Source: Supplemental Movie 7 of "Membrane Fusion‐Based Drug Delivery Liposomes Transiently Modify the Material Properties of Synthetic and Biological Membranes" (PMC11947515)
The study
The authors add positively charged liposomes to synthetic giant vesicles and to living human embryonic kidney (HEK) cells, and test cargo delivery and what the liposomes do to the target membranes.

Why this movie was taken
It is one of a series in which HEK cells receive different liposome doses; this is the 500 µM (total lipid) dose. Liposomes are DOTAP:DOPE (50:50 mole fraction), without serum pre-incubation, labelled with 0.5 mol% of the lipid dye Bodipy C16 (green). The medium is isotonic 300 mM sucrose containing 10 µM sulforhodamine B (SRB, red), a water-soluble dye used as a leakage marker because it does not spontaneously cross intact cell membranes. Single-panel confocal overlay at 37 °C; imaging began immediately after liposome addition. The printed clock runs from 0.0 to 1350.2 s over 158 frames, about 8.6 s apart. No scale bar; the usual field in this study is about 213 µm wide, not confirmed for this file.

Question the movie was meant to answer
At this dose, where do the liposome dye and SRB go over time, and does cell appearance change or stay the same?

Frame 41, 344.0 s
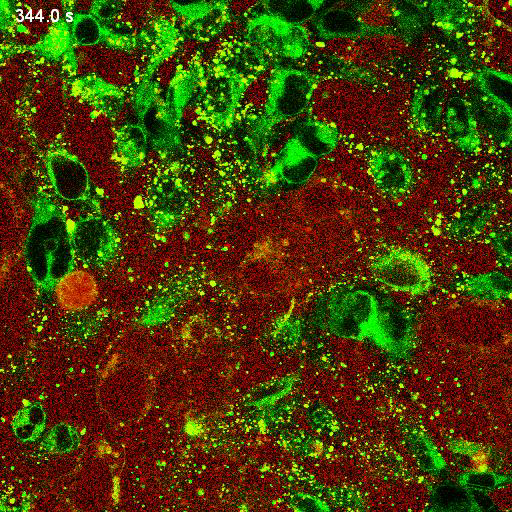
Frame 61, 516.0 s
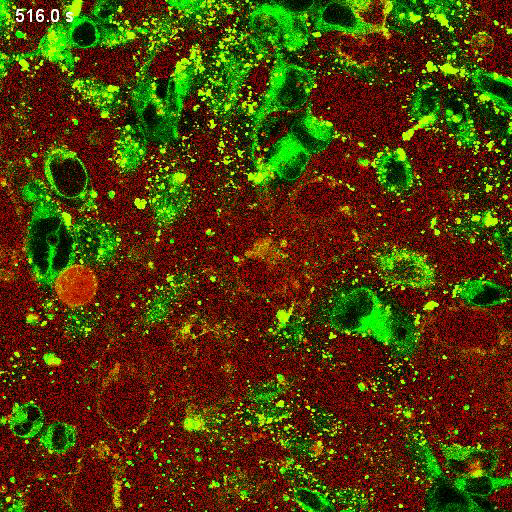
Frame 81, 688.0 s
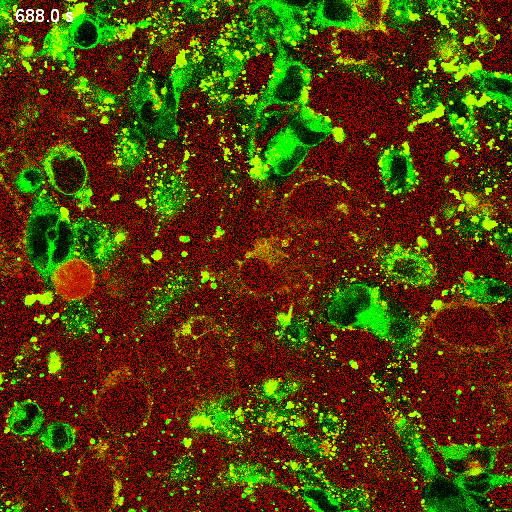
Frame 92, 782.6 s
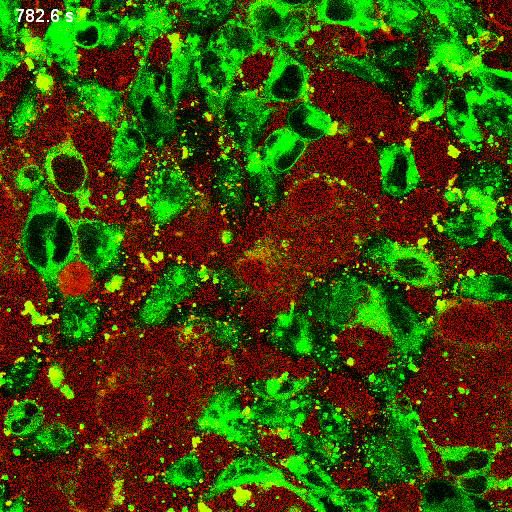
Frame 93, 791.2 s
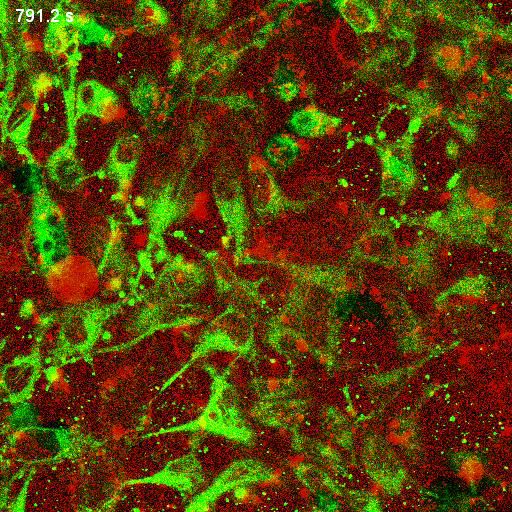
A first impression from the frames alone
A folded compartment smooths abruptly before a minutes-long SRB leak, then becomes notched. The Bodipy-lined folds disappear between about 266 and 301 s, leaving a taut dark oval while Bodipy in the adjacent cell body falls. The interior is still strongly SRB-poor then and fills over many minutes. From about 800 s its upper edge becomes notched and the section smaller. This order suggests mechanical or osmotic swelling of a nucleus first and slow dye entry later, followed by partial deflation. A small or intermittently sealing plasma-membrane lesion would fit better than wide rupture. This is the only cell whose permeabilisation can be followed here.

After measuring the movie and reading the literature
Folded nucleus springs smooth as cell turns leaky
In one measured liposome-treated cell, what is probably the nucleus shrinks and folds, then springs back to a smooth oval within about half a minute at about the time a leak dye begins a slow, many-minute entry; one more cell, judged only by eye at a lower dose, looks similar but fills faster.

Tests this finding needs but cannot have here: a nuclear marker, z-stacks, and an ion or calcium reporter. The one test of order that could be run, dye onset against smoothing, did not separate them.

HEK cells in isotonic sucrose with a high dose of cationic liposomes round up, retract, and some leak. The first reader picked one cell whose folded dark oval smooths abruptly before SRB enters slowly.

The smoothing is real. In frames 31-36 (258-301 s) green inside the oval falls from 85 to 19 and the outline grows from about 1050 to 1285 px, reaching about 1400 by 516 s. Distant cells hardly change then, and the displaced focal slice of frame 92 still shows a smooth oval. Immediate neighbours do shift a little later, so some local movement remains possible.

The beginning was missed. At frame 1 the oval is smooth and about 1500 px; it then shrinks and folds. The event is a rebound, not swelling of a nucleus that was always folded.

The claimed order is too strong, but not refuted. Raw core SRB stays at 0.16-0.19 of medium until frame 36 and is 0.23 at frame 38, which favours the first reader. Fitted onset is 286 s without and 260 s with bleed-through correction, overlapping the smoothing. I favour one event, a leak with nuclear re-expansion, at about 60%, and swelling before the dye-permeable leak at about 25%.

Slow filling is confirmed in this cell: a shelf at 0.5-0.6 from 800 to 1200 s, then about 0.97 at 1350 s, while an intact neighbour stays dark. Notching and a 15-18% smaller section follow. A small or resealing lesion is untested, and aggregates touching the cell may add to the last rise.

Counts are low. One cell is measured. One cell in the 400 µM movie looks similar by eye, but fills within about three frames, so slow entry is not general. Leaking cells in the 100 µM movie do not show the sequence, and one is filled with an indented nucleus.

The source reports permeabilisation at 500 µM and end-point, all-or-none filling (Figure 5); it says none leaked in the 400 µM movie, where at least one seems to. Nuclear rounding at membrane failure is described in pyroptosis (PMC6294780). What is left as new is one cell's fold-and-rebound and its minutes-long half-filled state, which an end-point reading would miss. Nuclear identity and mechanism are inferred.

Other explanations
1. Nuclear or cell swelling BEFORE the dye-permeable leak (the first reader's order), about 25%. For: red is not visibly above baseline until frames 37-38, when the oval is already smooth; uncorrected onset of 286 s lies late in the smoothing. Against: the ranges overlap, and falling green bleed-through masks early red. A leak to ions and water before SRB would look the same. 
2. Focus or local tilt showing another slice of an unchanged nucleus, about 10%. For: no z-stack; the movie has a focus excursion at frames 92-93, and nearby regions shift at frames 36-39. Against: distant patches are stable, and in the displaced slice of frame 92 the oval is smooth, though that slice was taken 8 min later. 
3. Vacuole or bleb, about 4%. Against: nucleus-like size and rim from frame 1, and core green before smoothing unlike the nearby vacuoles. Not excluded without a marker. 
4. Splice or display artefact, about 1%: frame differences are smooth except at 92-93, no repeated frames. 
Late rise at 1200-1350 s: renewed lesion, or local haze from aggregates on the cell; the dark neighbour argues only against field-wide haze.

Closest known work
Nearest opened: PMC6294780 (passages). In pyroptotic macrophages the nucleus rounds concurrently with loss of membrane integrity, cells swell before rupture and contract after lysis. Same: rounding tied to dye entry, later shrinkage. Different: gasdermin pores, macrophages, nucleus condenses. Left as new: fold-then-rebound of a probable nucleus and a half-filled shelf of minutes, in 1 measured cell under cationic liposomes. 
PMC11947515 (source, opened): permeabilisation without this sequence. 
Not opened, title/abstract only: PMC9410708 (colloid osmotic control of nuclear size in fission yeast), PMC4629133 (nuclear and cellular swelling in necrosis), PMC13650492 (nuclear wrinkles in epithelial cells), PMC6669649 (conditions for fusion of cationic liposomes with cells).

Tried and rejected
Fixed boxes for the cytoplasmic lobe and vacuole drifted onto medium or other cells; replaced by wedge profiles. Threshold segmentation failed while the oval was folded; replaced by ring tracing, itself rejected at frames 9 and 17-27. The red sphere as a focus gauge: it also changes size on its own, so it cannot calibrate depth. A region near x 345-395, y 40-60 was tested as a second leaking cell in this movie: already red by frame 20, so not usable. Global shift search: no integer-pixel jump. Movie 5 as a repeat: rejected, transition not visible.

